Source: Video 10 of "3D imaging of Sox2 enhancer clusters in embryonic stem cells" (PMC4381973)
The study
The authors image single Sox2 molecules in the nuclei of living mouse D3 embryonic stem cells, to map where Sox2 binds stably and to measure how it moves and searches for its DNA targets.

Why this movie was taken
To record slow and fast Sox2 behaviour in the same cell. HaloTag-Sox2 is sparsely labelled with two dyes, so each bright spot is meant to be a single labelled molecule. Left: JF646 channel, weak excitation and long exposure (500 ms, 2 Hz), which blurs fast molecules and favours bound ones; used to map stable binding sites. Right: JF549 channel, strong excitation and short exposure (10 ms; text says 100 Hz), used to track fast diffusion and binding. 2D wide-field imaging, 100x objective, no drug treatment mentioned. Each panel has its own printed clock (left in s, right in ms), running from 0 to about 65 s; the right clock seems to advance about 20 ms per frame. The scale bar length is not stated for this movie.

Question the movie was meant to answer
Where and for how long do Sox2 molecules stay in place, and how do they move in those same regions?

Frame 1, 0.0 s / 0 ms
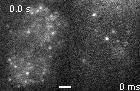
Sox2 helps keep embryonic stem cells pluripotent: its HMG domain grips the DNA minor groove and bends it, often beside Oct4 at enhancers. From other live-cell work, a Sox2 molecule alternates between 3D diffusion, nonspecific DNA contacts lasting about a second or less, and specific binding lasting roughly ten seconds, so most molecules are searching at any instant. The experiment asks where the stable stops occur and how other Sox2 molecules move through those same regions.

At the start, some Sox2 already appears held on chromatin. In the long-exposure JF646 channel, about twenty compact spots stand out, and a molecule must stay nearly still for much of 500 ms to form one. They are unevenly spread, with groups in an upper and a lower region and fewer between. These may be parts of one nucleus or two neighbouring nuclei, and the grouping could reflect enhancer-rich chromatin, but one frame cannot separate this from chance or focal depth. The haze around the spots probably combines moving and out-of-focus Sox2.

The 10 ms JF549 exposure catches two bright, compact molecules and several fainter, broader ones. The faint ones could be moving or out of focus, and even the sharp ones are not yet shown to be bound; persistence in later frames will test that.

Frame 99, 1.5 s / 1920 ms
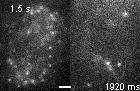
Sox2 shows two behaviours here: some molecules hold their place on chromatin while others come and go within fractions of a second. In the JF646 channel, many spots keep their positions through 1.5 s, as expected for stable binding. A few dim, and others sharpen or appear along the lower nuclear region, which may be new arrivals, though refocusing or dye blinking could look the same. These spots partly fill the gap between the two groups, so one elongated nucleus now seems likelier.

One of the two sharp JF549 molecules from the start was probably bound: it is still in the same place at about 960 ms but gone by 1320 ms. A stop of about a second could end in dissociation, but strong excitation makes bleaching equally plausible. The other was gone by 360 ms. The molecules now visible are mostly different ones, and the diffuse streak may be fast Sox2 smeared within 10 ms or overlapping molecules; it does not demonstrate sliding along DNA.

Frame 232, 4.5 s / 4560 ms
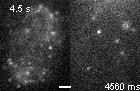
Some Sox2 now stays on chromatin well beyond the second or so expected of nonspecific DNA contacts, while other molecules keep turning over. In the JF646 channel, several spots along one nuclear side and in the lower region hold their positions throughout 1.5–4.5 s. This fits specific binding, although a new molecule quickly occupying the same site could look identical. The brightest nuclear-side spot gains brightness within one exposure at 3.0 s without moving, and mostly keeps the gain; a second molecule settling beside the first, or better focus, could explain this. One molecule on that side disappears by 2.0 s, and a neighbouring spot along the lower edge fades by about 2.5 s; unbinding, bleaching or loss of focus could explain either.

JF549-labelled Sox2 changes faster. Of five sharp molecules at 2880 ms, one holds its place to 3120 ms and another, dimmer, to 3360 ms, while the other three are already gone by 3000 ms. Two more stay put for longer, from 1800 to 2400 ms and from 3000 to 3840 ms, so they were probably bound for 0.6–0.8 s. The broad, faint patches are probably searching or out-of-focus molecules. The earlier streak is gone by 2400 ms, so it was transient, but its cause remains unresolved.

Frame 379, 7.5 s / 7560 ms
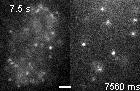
Several Sox2 sites now outlast six seconds, which strengthens the case for specific binding. In the JF646 channel, the brightest molecule and its neighbour along the nuclear side, and one in the lower region, still hold their places, approaching the roughly ten-second residence known from other work. Turnover continues around them: a molecule at the lower edge is lost between 6.0 and 6.5 s, while one in the nuclear middle becomes visible by 7.0 s and remains at 7.5 s, a probable new binding event, though refocusing or blinking is possible.

JF549-labelled Sox2 also shows longer stops. One low in the nucleus is at the same place in every view from 5640 to 7080 ms but gone by 7560 ms; another, higher up, recurs from 5640 to 6600 ms. Both were probably bound for about a second or more, perhaps during specific binding cut short by bleaching, or in a long nonspecific contact. Most others change position between views, consistent with search.

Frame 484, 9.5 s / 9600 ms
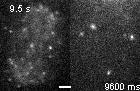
Sox2 is still held at the two nuclear-side JF646 sites, which have now lasted about eight seconds, close to the residence time known for specific binding. The spot in the nuclear middle behaves differently: from 8.0 to 9.5 s it ends up displaced toward the opposite side while the brightest bound molecule stays put. This weakens my earlier reading of it as a new binding event at a fixed site. It could be Sox2 on a locally mobile chromatin segment or successive molecules at neighbouring sites, but whole-cell drift is unlikely.

Three JF549 molecules present at 7560 ms remain in place at 7920 ms, so they were probably bound. One leaves a dim signal at the same position until 8640 ms, suggesting a stop of about a second, though defocus or a second molecule could explain the dimming. Few sharp molecules are seen at 8280–8640 ms. Two others then hold position from 9360 to 9600 ms, while a bright one at 9000 ms is gone by 9360 ms, through unbinding, bleaching or loss of focus.

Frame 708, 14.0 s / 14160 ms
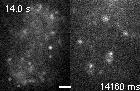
Sox2 is still held at the two nuclear-side JF646 sites, seen since the start and now about 14 s old. That fits specific binding: if release is random around a mean of roughly ten seconds, some molecules should outlast it, though rebinding by another molecule remains possible. The displaced molecule in the nuclear middle is lost after 10.0 s, having drifted back slightly. A dimmer neighbour beside it lasts to 13.5 s and is gone by 14.0 s. Because both were visible at once, this second site does not explain the displacement. Sox2 on a locally mobile chromatin segment, or successive molecules at closely spaced sites, both remain possible. Three molecules in the lower nucleus are also lost between 9.5 and 13.5 s, and the haze dims, probably partly through bleaching.

One JF549-labelled molecule far along the nuclear side holds the same place from 10800 to 12840 ms at nearly constant brightness, then vanishes by 12960 ms, so Sox2 was probably bound there for about 2 s before one-step release or bleaching. Another is sharp at 11160 ms but broader and dimmer at 11880 ms, probably moving out of focus. A ring-like signal at 12600 ms suggests an out-of-focus molecule, supporting that reading of some broad patches.

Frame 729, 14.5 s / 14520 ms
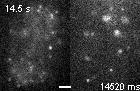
Sox2 search and binding continue side by side. In the JF646 channel, the brightest nuclear-side site is unchanged and its neighbour is dim but still visible, so both stops lengthen to about 14.5 s. At the upper end of the nucleus, a curved signal is made of two compact spots. Both have kept their places since the start, so they are probably two long-held molecules close together rather than new arrivals.

One sharp JF549-labelled molecule low in the nucleus holds its place from 14160 to 14280 ms and is gone by 14400 ms, a possible brief stop. Most others do not recur across gaps of about 120 ms. A transcription factor diffusing at a few µm²/s would travel roughly a micrometre in that time, so mobile molecules cannot be linked here.

One broad patch in the upper nucleus stays put throughout and brightens, so it is probably Sox2 held out of focus. Breadth alone therefore does not indicate search.

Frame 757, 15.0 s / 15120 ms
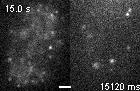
Sox2 is making short stops as well as long ones, and the JF549 channel now catches several of them. One broad, bright molecule in the upper nucleus keeps its place from 14520 to 14760 ms and is gone by 14880 ms, so it was probably held out of focus for at least a quarter second before unbinding, bleaching or leaving the focal depth. Along the nuclear side, a dim molecule recurs at one position from 14520 to 15120 ms. Another, in the lower nucleus, brightens at 14640 ms, then fades and leaves only an intermittent, faint signal there; blinking, defocus or a second arrival could explain this. Such stops fit brief nonspecific contacts, or specific binding seen only in part.

The other sharp molecules mostly change position between views, as expected during search.

In the JF646 channel, Sox2 remains at the brightest nuclear-side site and, dimly, at its neighbour, now for about 15 s. At the upper end, one of the two long-held molecules drops out at 15.0 s, after about 14.5 s in place, while the other stays. Local unbinding or bleaching is therefore likelier than a focus shift.

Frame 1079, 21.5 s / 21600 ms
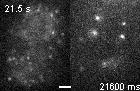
One of the longest Sox2 stops now ends, at least in part. In the JF646 channel, the brightest nuclear-side spot, seen since the start, stays bright through 21.0 s, then loses more than half its signal in one exposure at 21.5 s. Such a sudden loss is what one bound molecule should give when it unbinds or its dye bleaches. A dimmer, compact spot remains at almost the same place, so a second Sox2 was probably bound unresolved beside it, or replaced it at once. The dim neighbour, also about 21 s old, and other nearby spots do not change, so a shift in focus of the whole cell is unlikely.

Elsewhere, Sox2 holds at several sites through the whole interval: along the upper nuclear side and at two places on the opposite lower side. A molecule appears beyond the upper nuclear side by 21.0 s, and two more by 21.5 s in the lower half, one beside a persistent site; these have yet to prove stable.

One sharp JF549-labelled molecule low on the opposite side holds its place from 17400 to 19080 ms, with a weaker signal there to 20280 ms, so Sox2 was probably bound for at least 1.7 s. Most others do not recur, and different molecules keep appearing, so a fluorescent searching pool remains.

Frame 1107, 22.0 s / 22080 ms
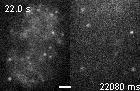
Sox2 keeps reshuffling its shorter stops while the long ones hold. In the JF646 channel, one molecule newly appears by 22.0 s in the middle of the nucleus, beside two sites that stay occupied: the dimmed nuclear-side one and its neighbour. To stand out so compactly it must have been nearly still for much of the exposure, so it is probably a new binding event, though refocusing or dye recovery is possible. Of the two recent arrivals in the lower half, the one beside a persistent site is gone, a probable brief contact, while the other keeps its place. A bright molecule on the upper nuclear side and one at the lower edge remain.

One dim JF549-labelled molecule low in the nucleus recurs at the same position from 21600 to 22080 ms, so Sox2 was probably bound there for about half a second or more. Another holds from 21720 to 21840 ms. By 21960 ms a bright signal lies nearby instead, which could be the same molecule after release or a different one. Two others persist only from 21600 to 21720 ms, one of them dimming. The remaining sharp molecules change position between views, consistent with search.

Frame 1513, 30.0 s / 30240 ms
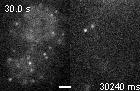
Sox2 keeps adding stable stops while older sites are vacated, so binding and release are running together. In the JF646 channel, one molecule settles in the middle group by 23.5 s and another near the opposite upper edge by 24.0 s, each appearing within one exposure. Both remain at 30.0 s, after about 6.5 and 6 s, which favours specific binding. The dim neighbour of the once-brightest nuclear-side site, held since the start, vanishes in one step after 26.5 s. Its surroundings do not change, so one Sox2 unbinding or one dye bleaching after nearly 27 s is likelier than a focus shift.

In the lower nucleus, a bright molecule appears by 27.0 s where a fainter one stood until about 23 s, with no clear spot at 26.0 s. Sox2 may be revisiting the same chromatin site, though dye blinking could look similar.

One dim JF549-labelled molecule low in the nucleus stays in place from 22080 to 23640 ms, a stop of about 1.6 s. Another, mid-nucleus, is bright at 26160 ms and recurs, dimmer, to 27600 ms, a probable stop of 1.4 s. Sharp molecules are absent at 28920 ms, but two appear at 30240 ms: the fluorescent pool is sparse, not exhausted.

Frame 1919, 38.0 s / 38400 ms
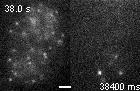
Sox2 is holding most of its stable sites while the searching pool keeps turning over around them. In the JF646 channel, the molecule that settled near the opposite upper edge by 24.0 s is still in place at 38.0 s, a stop of about 14 s, and the middle pair also remains. A dim site below that edge molecule, present on and off since the start, becomes clearer toward 38.0 s, so it is an old site rather than a new arrival. A new molecule does settle low in the nucleus by 32.5 s and remains, probably another specific binding event. The long-held upper nuclear-side site drops out for the single exposure at 37.5 s and is visible again at 38.0 s, as expected from a dye blink or a rapid replacement. The bright lower-nuclear molecule seen from 27.0 s keeps its position but fades after 31.5 s. One dye should bleach in a single step, so a shift in depth, or loss of one of two unresolved molecules, explains this better. A broad patch brightening in the upper nucleus is probably out-of-focus Sox2.

No sharp JF549-labelled molecule clearly persists between successive views about 1.4 s apart, although one low in the nucleus holds for 1.1 s, from 36240 to 37320 ms. Sharp molecules and ring-like, out-of-focus ones coexist at 35640 ms, showing Sox2 spread through nuclear depth.

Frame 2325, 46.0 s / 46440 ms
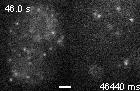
Sox2 stays on chromatin at several sites for much longer than the usual residence, while neighbouring stops begin and end. In the JF646 channel, the molecule near the opposite upper edge is still in place at 46.0 s, after about 22 s. With random release around a ten-second mean, roughly one stop in nine would last that long, though rebinding at the same site could look identical. The weaker site below it persists dimly. Along the upper nuclear side, the site that dropped out at 37.5 s is back at full strength by 39.0 s and holds through 46.0 s; apart from that gap it has been occupied since the start. A dimmer molecule higher on the same side, also present since the start, vanishes after 38.0 s. Another settles mid-nucleus by 42.0 s and remains, a probable new binding event. One of two adjacent molecules in the middle group is lost by 39.5 s while its partner stays, and a long-held spot on the opposite lower side loses about half its signal at 45.0 s; local unbinding or bleaching is likely for both.

Two JF549-labelled molecules make longer stops: one in the upper nucleus from 43920 to 45840 ms and one on the opposite side from 43680 to 45360 ms, so Sox2 was probably bound for 1.7–1.9 s. No sharp molecules stand out at 41040 ms, yet several do at 43800 ms, so the pool still supplies fluorescent Sox2.

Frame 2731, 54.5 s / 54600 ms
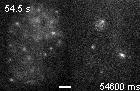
Sox2's slow binding is now visible in the fast channel too. One sharp JF549-labelled molecule low in the nucleus, absent at 47400 ms, holds the same place at steady brightness from 47520 to 52440 ms and is gone by 52560 ms. A continuous stop of 4.9 s is the longest seen in this channel and outlasts a typical nonspecific contact, so it was probably specific binding ended by release or bleaching; with no gap longer than 120 ms between views, rebinding is unlikely. Most other JF549-labelled molecules hold for less than a second, so the searching pool keeps turning over.

In the JF646 channel, Sox2 near the opposite upper edge has now stayed for about 30 s. With random release around a ten-second mean, roughly one stop in twenty lasts that long, so repeated rebinding at a favoured site deserves more weight. An upper nuclear-side site and the lower-edge site, occupied since the start, and the mid-nuclear site also remain. A second upper nuclear-side site, held since the start, is lost in one step at 49.0 s, and two lower-nuclear molecules are lost by 47.5 and 49.0 s, while the lower-edge molecule stays sharp. Local unbinding or bleaching is therefore likelier than a focus shift. Higher on the nuclear side, Sox2 reappears by 54.0 s at the place vacated at 38.5 s, perhaps a revisit.

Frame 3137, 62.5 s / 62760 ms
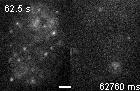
Sox2 keeps its longest-held sites occupied to nearly the end of the recording, while new stops begin in the lower nucleus. In the JF646 channel, the site near the opposite upper edge stays occupied in every view and has now lasted about 38 s. The upper nuclear-side and lower-edge sites go further: apart from one missed exposure they have been occupied since the start, about 62 s. With random release around a ten-second mean, about one stop in 45 would last 38 s and only one in 500 would last 62 s. Repeated rebinding, an unusually stable complex, or dye stuck near the nuclear rim is therefore likelier than ordinary residence. The mid-nuclear and opposite-side sites also hold. Two spots emerge in the lower nucleus by 61.0 s and remain at 62.5 s, probably new binding events, though 1.5 s is too short to call them specific and refocusing could look similar.

One JF549-labelled molecule holds its place from 56760 to 57960 ms, a probable stop of 1.2 s. A signal returns there in one view at 58680 ms, after about 0.6 s of darkness, so it blinked or another molecule visited. A dim one at the nuclear edge holds for 1.6 s, from 60600 to 62160 ms. The last two views hold mostly faint or broad signals, perhaps from bleaching, although the pool has rebounded from similar lulls before.

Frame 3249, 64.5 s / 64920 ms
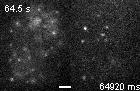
Sox2 ends the recording as it began: stable stops at some sites, brief ones around them. In the JF646 channel, the site near the opposite upper edge remains occupied after about 40 s at unchanged brightness. The upper nuclear-side, lower-edge and one lower-nuclear site also hold, while the mid-nuclear molecule dims at 64.5 s but is still visible. In the upper nucleus, a molecule that arrived at 61.5 s fades from view at 64.5 s. Near it, another appears at 63.5 s, brightens at 64.0 s and is gone by 64.5 s, so it was probably a brief contact.

The JF549-labelled pool rebounds, so the earlier lull was not lasting depletion by bleaching. One molecule low in the nucleus recurs from 63120 to 64200 ms and is then lost. Two upper ones hold from 63240 to 64440 ms and from 64080 ms to the end. These were probably bound for about 0.8–1.2 s or more, compatible with nonspecific contacts or truncated specific binding. Views only 360 ms apart reveal such stops better than wider ones, so more recurrence does not mean more binding.

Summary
Sox2 probably finds its targets by trial and error: it diffuses, makes brief DNA contacts and occasionally binds stably. About twenty JF646 spots were present at 0 s, and persistent sites, brief stops and probable new arrivals coexisted throughout. The brightest nuclear-side site lost more than half its signal in one step at 21.5 s, leaving a dimmer molecule at the same place to the end. Its neighbour vanished in one step after 26.5 s, and an upper nuclear-side site after 48.5 s. New stops appeared at 22.0, 23.5, 24.0, 32.5 and 42.0 s while neighbours stayed put, so refocusing of the whole cell is unlikely.

In the JF549 channel about 160 stops lasted at least 0.36 s, with a median of 0.6 s. Twenty-five exceeded 1 s, and the longest was unbroken for 4.9 s (47,520–52,440 ms). Lulls at 28,920 and 41,040 ms were followed by new molecules, so the visible pool was not exhausted. Bleaching, blinking and focus loss limit every duration.

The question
Partly answered. JF646 shows where Sox2 stays: unevenly spread sites. Of 78 positions followed, 37 were occupied for 10 s or more, 12 for 30 s or more and five from 0 to 64.5 s, with gaps of up to 1 s allowed. Most transcription factors are reported to reside for under 20 s [PMC5156526], so single ordinary stops are unlikely to explain the longest ones. These are occupancy times; they become residence times only after correction for bleaching and rebinding. Several of the longest sites lie at the dim rim of the nuclear haze, so stuck dye is possible.

JF549 shows turnover and stops of about 0.36–4.9 s. Sharp, bright JF549 molecules were still in place 120 ms later in 57% of cases, against 6% expected by chance, so many were already bound rather than searching. Movement between stops is not resolved: views 120 ms apart cannot link fast molecules. Stops in the two channels did not coincide more than when one map was shifted at random, and JF549 stops did not revisit the same spots more than chance. One cell and unverified channel alignment make this a weak test. The two dyes mark different molecules.

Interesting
1. Sox2 signal is present nearly continuously from 0 to 64.5 s at the upper nuclear-side and lower-edge positions. The first drops out for one exposure at 37.5 s and returns. These could be favoured, rapidly refilled chromatin sites. Confidence: high for occupancy, low for cause, since stuck dye is possible at the edge. Test: compare DNA-binding mutants, and use dark intervals between exposures to separate bleaching from release.

2. The bright nuclear-side site fell to a steady, dimmer level at 21.5 s and stayed there to 64.5 s, and a site on the opposite lower side lost about half its signal at 45.0 s. Two Sox2 molecules may have been bound within one unresolved spot, as at clustered enhancer sites, or one replaced another. Confidence: high for the step, low for cause. Test: calibrated step analysis with a labelled locus.

3. A broad patch in the upper nucleus, not evident at 21.5 s, brightens around 35–40 s, fades, then returns from about 48 s and remains to 64.5 s while the surrounding haze dims slightly. It could be one or more molecules out of focus, or local Sox2 accumulation. Confidence: moderate that it brightens, low on cause. Test: 3D imaging with a dense Sox2 or enhancer marker.

